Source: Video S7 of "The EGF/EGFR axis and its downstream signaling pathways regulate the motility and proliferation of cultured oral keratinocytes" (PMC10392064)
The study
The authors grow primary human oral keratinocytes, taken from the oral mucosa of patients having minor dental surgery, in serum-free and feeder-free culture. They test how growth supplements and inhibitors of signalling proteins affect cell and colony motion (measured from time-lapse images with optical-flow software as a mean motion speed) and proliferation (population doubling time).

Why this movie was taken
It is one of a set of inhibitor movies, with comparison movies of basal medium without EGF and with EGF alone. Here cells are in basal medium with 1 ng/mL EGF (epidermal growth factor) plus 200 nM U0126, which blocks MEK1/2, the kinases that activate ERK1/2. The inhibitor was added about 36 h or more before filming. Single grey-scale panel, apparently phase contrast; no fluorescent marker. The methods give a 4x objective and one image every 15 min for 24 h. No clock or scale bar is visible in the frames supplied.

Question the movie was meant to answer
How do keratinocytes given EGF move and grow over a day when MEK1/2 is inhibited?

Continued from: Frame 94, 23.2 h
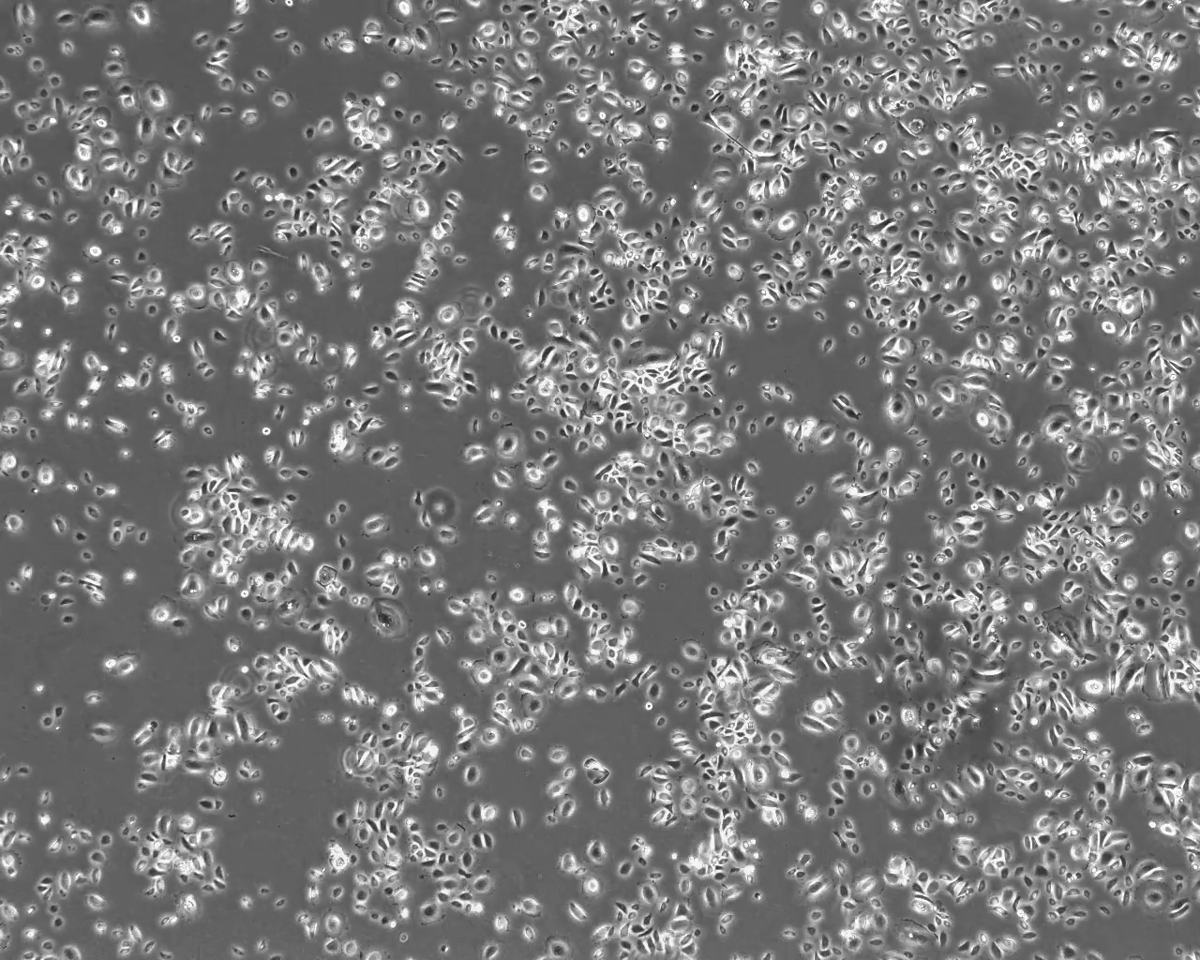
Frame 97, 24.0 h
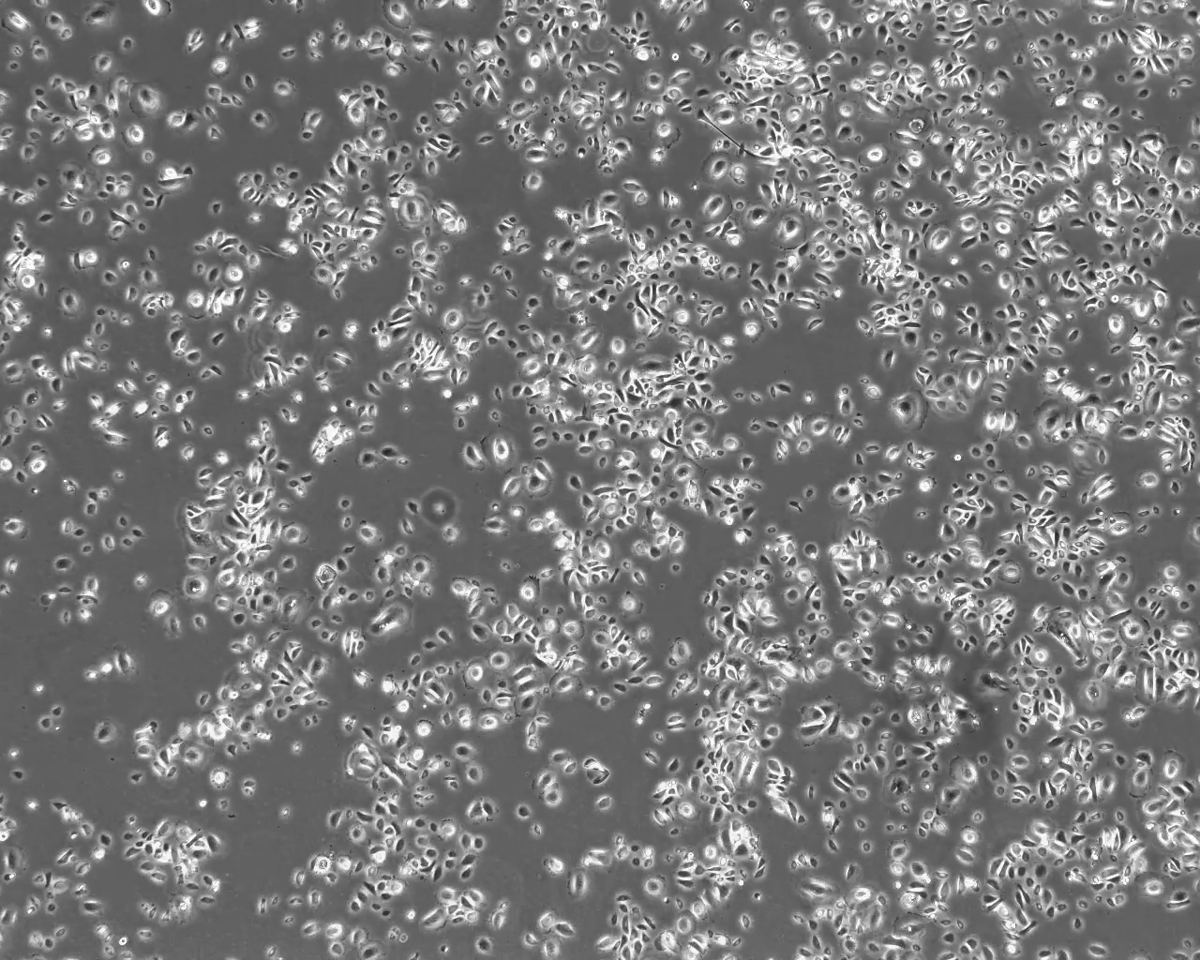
The keratinocytes end the day still crawling rapidly, with no obvious slowing, and their latest alignments give way too. Along the flank of the left-hand cluster, the side-by-side file lasts to 23.5 h but is gone by 23.8 h, while the cluster redraws into a narrow column. My suggestion that it was leading cells outward therefore gains no support. Elsewhere, a bright row in the upper dense region scatters while an oblique chain forms nearby, as expected of brief following or contact steering.

The large cell that had rounded elongates again by 23.8 h without leaving its site, so its loss of a dominant front was probably temporary. Near the smudge, long cells stay packed around a large neighbour, perhaps held by stronger adhesion.

Cells are still dividing at the end: above the left-hand cluster, one that stayed a rounded ring to 23.5 h is a doublet at 23.8 h. Over the movie, cell number rises by roughly 60–75% and covered ground from about 44% to 61%, with no tight sheet. Vigorous crawling and proliferation thus both persist at this dose, through residual ERK or other EGFR branches. Any effect of U0126 on speed or doubling time still requires the comparison movies.

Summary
EGF activates EGFR on these basal-type oral keratinocytes, which signals through Ras–Raf–MEK1/2–ERK and through parallel branches such as PI3K–Akt. U0126 blocks the MEK step, probably only partly at 200 nM. The cells were already adapted to the drug when filming began, and they crawled and divided for all 24 h. A typical cell moved about a quarter of a body length per 15 min, roughly a body length per hour; the typical step fell only slightly as the field filled. Contacts formed and broke within tens of minutes to a few hours. A file entered the clearing at about 14.0 h, detached at 15.2 h and loosened after 16.8 h, and a knot near the field's edge opened at about 19 h. Divisions occurred throughout: a spread cell rounded to a small bright ring for about 30–60 min, became a doublet and left two spreading daughters. Cell number rose about 1.6- to 1.75-fold and covered ground from about 44% to 61%, most strongly in the crowded half, yet no tight sheet formed.

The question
Under MEK1/2 inhibition, EGF-treated keratinocytes keep crawling rapidly, mostly as individuals that briefly align, and they proliferate, with cell number doubling in very roughly 26–29 h in this field. Division is the evident source, though cells entering or leaving the field were not counted. Set beside the other films, early steps resemble those with EGF alone and are about three times those in basal medium, whereas cells given an EGFR inhibitor or a PI3K inhibitor move less over an hour. This suggests that EGF-driven motility depends little on full MEK activity here. By the same rough count, cells increase about threefold with EGF alone, twofold in basal medium and 1.6-fold with U0126, so the drug may slow growth more than motion. These are one film per condition, at different densities, counts are less reliable in crowded fields, and the fastest cells are the hardest to follow. The movie does not report how far ERK was inhibited, so residual activity may sustain both behaviours.

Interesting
1. Small cells repeatedly line up flank to flank in files that dissolve within an hour or two (14.0–17.2 h, for example). This could be following or contact steering; some pairs are simply sisters, as at 10.0 h. I am confident of the pattern, less so of the cause. Tracking cell order, lineage and velocity within files, with Rac inhibition, would test it.

2. Large, flat cells are not one class. Some round up and elongate again in place (23.2–23.8 h), but one keeps a single course from the central group across the clearing for at least 20 h at about 0.8 small-cell lengths per hour, lamella leading, through changes of outline and neighbours. A fairly large, spread cell also divides (2.8–4.0 h). Stable polarity in some and strong adhesion in others could explain this. Paxillin and involucrin staining after tracking would help. My confidence in the track is high, in the cause low.

3. Cells multiply without joining. In basal medium they form compact islands with shared borders, and with EGF alone they also pack into continuous patches, whereas here gaps persist between most neighbours. If the medium is otherwise the same, low calcium alone is unlikely to explain this; MEK inhibition, lower density or culture differences might. Staining E-cadherin and desmoplakin at matched density, with and without U0126, would separate these. My confidence is moderate.

